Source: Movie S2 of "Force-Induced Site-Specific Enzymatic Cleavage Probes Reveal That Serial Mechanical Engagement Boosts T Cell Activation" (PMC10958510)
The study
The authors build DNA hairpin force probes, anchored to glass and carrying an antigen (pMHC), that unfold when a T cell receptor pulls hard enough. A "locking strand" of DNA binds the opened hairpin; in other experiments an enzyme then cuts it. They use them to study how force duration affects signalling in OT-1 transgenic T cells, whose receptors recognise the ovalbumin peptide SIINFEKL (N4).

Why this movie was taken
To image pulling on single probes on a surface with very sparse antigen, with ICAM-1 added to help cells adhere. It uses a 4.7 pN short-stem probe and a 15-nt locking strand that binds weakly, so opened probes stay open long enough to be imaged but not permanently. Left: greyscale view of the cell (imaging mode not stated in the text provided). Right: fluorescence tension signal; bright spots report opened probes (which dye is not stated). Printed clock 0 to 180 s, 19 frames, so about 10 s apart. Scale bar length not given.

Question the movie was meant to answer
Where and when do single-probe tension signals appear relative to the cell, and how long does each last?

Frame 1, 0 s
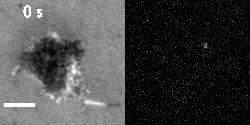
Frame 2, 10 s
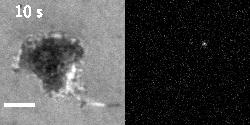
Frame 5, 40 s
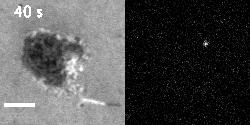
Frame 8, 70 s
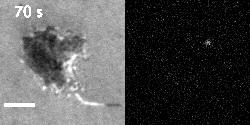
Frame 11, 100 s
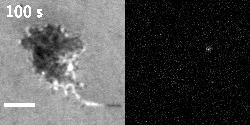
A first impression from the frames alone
A supposedly glass-anchored tension signal wanders in a confined loop and returns near its start. Seen: the signal moves outward and toward the top edge until about 70 s, along the lobe's rim toward the lifted membrane until about 100 s, and back inward by 130 s, nearly closing a loop. A smaller outward and inward excursion follows, and the signal ends about one spot width from its start. Its net displacement is much smaller than its path. Established: an opened DNA hairpin lengthens by only tens of nanometres, so stretch cannot explain the path. Inference: confinement around one area fits neither a rigid single anchor nor a probe freely carried by the membrane. It could be a probe freed from the glass but held in a small membrane patch, a few nearby probes taking turns, or a fluorescent vesicle or membrane patch held under the lobe.

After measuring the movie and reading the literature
A "glass-anchored" force signal wanders under T cells
A glowing spot taken to mark one glass-fixed force probe pulled by a T cell wanders over about a micrometre, and fainter spots under two neighbouring cells in the same recording also move, so the signal does not stay at one fixed probe, although whether the cell carries a torn-off probe is untested.

No movie here can show detachment or prove that the light comes from a probe: there is no anchor dye, no null-antigen surface and no probe-free cell. What follows is a measured movement with an inferred cause.

A tension probe tied to glass should light up where it is tied, since an opened hairpin adds only tens of nanometres. In Movie S2 the bright spot does not stay put. Fitted in 19 of 19 frames, it travels 4.4 um in 180 s, spans 1.2 um and ends 0.55 um from its start; localisation error is about 0.04 um and background drift about 0.1 um. Shuffling its positions in time doubles the path, and none of 20,000 shuffles was as short.

The wider view, Movie S3, is the same recording. Spots under two other cells also move, 3.6 and 1.9 um in 140 s, independently of the first. Tracks on empty areas never reach their signal-to-noise, and injected static spots stay within 0.26 um in 95% of trials. So 3 of 3 tracked spots move. Probes without cells in Movie S1 stay within two pixels.

The confined loop is weaker. It occurs in 1 of 3 spots, and random walks with the same steps return as close in 20% of runs.

I favour a probe pulled loose and held by the cell near a restless edge, but only at about even odds. Edge-keeping is clear over all frames and marginal over the first 16, and the spot is broader than a still single dye. A vesicle or granule is possible, because an unattached cell glows in this channel. A relay between fixed probes is also possible. Countable spots in Movie S1 make neighbours rare, but the mean intensity in Figure S10 could imply about one probe per square micrometre (inference). Against relay, positions do not group clearly into sites, and the slow lock release should leave earlier sites lit.

Figure S15 uses this cell to illustrate repetitive engagement. Its scan line follows the spot, motion goes unmentioned in the passages found, and only peak intensity is plotted; integrated signal follows that plot poorly. The nearest opened paper tracks deliberately mobile probes being translocated by T cells; rupture and uptake of glass-tethered DNA and edge extraction by B cells are also known. What remains new is the motion of a supposedly fixed probe signal in this assay. It is chiefly a caution. A dye on the anchor strand and a null-peptide surface would decide.

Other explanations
(1) Autofluorescent granule or vesicle, including endocytosed probe, about 23%. For: breadth; the unattached cell glows diffusely in this channel. Against, weakly: edge position; integrated signal about 3,400 display-derived counts, of single-probe order only if S1 settings apply.
(2) Spatially ordered relay among fixed probes, about 18% (raised from 8%). For: the breadth would fit neighbouring probes; ordered motion would follow a moving lobe; Figure S10 gives the 5 pM surface a mean excess of 108 units per pixel, which at about 3,400 units per probe would mean around 1 probe per um2 if units and settings match (inference), against 0.0035-0.011 per um2 from countable S1 spots. Against: at the S1 density one extra probe in a 1.2 um disc has probability 0.4-1.3%; BIC favours one broad cluster, though two clusters are virtually tied (155.0 vs 155.4), and 6 sites still leave 0.47 px residual vs about 0.24 px error; only one spot is seen at a time, whereas the lock half-life of 19.6 min should leave earlier sites lit unless bleached.
(3) Gold particle sliding with its probe, about 5%; untested.
(4) Drift, noise or channel shift, about 1%; rejected.
Stretch of one hairpin (tens of nm, established) cannot give 1.2 um.

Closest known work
Nearest opened: PMC12426984, single-molecule DNA-origami tension sensors on fluid bilayers; a probe near a T cell's edge is pulled above 8 pN, then translocated inward. Same: tracked opened hairpin under a T cell. Differs: probes deliberately mobile, with a permanent location dye. PMC10147940 (opened): cells rupture glass-tethered DNA probes and internalise the dye strand; designed rupture, mostly bulk readout, no single trajectory. PMC12107191 (opened): B cells extract antigen-DNA, over 90% from peripheral or distal zones on stiff bilayers, tracked as spots; B cells, bilayers. PMC8096839 (opened): single TCR force sensors on gel or fluid bilayers. PMC8880789 (opened): same group's covalently anchored TCR/LFA-1 probes; no such motion in passages read. PMC3701909 and PMC12354883: abstracts only. Left as new: motion of a supposedly gold/glass-anchored hairpin signal at very sparse antigen, in the recording offered as repeated engagement of one probe. The search covered open papers only.

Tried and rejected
Drift and common channel motion: rejected. Centroid noise: rejected. Orange S3 signal as leakage from bright RICM: rejected; bright RICM pixels have less orange. Compression noise as the source of the S3 tracks: rejected by signal-to-noise and static-spot injection; empty-area tracks wander a median 5.8 um, so displacement alone proves nothing there. Lobe-tip following: no correlation, detector failed late. Discrete sites: not favoured, not excluded. Off-line scanning as sole cause of S15D: correlation only -0.3 to -0.4, and authors moved the line. First S1 fit hit the plot frame and was discarded, repeated in a check. My first density argument against relay was too strong.

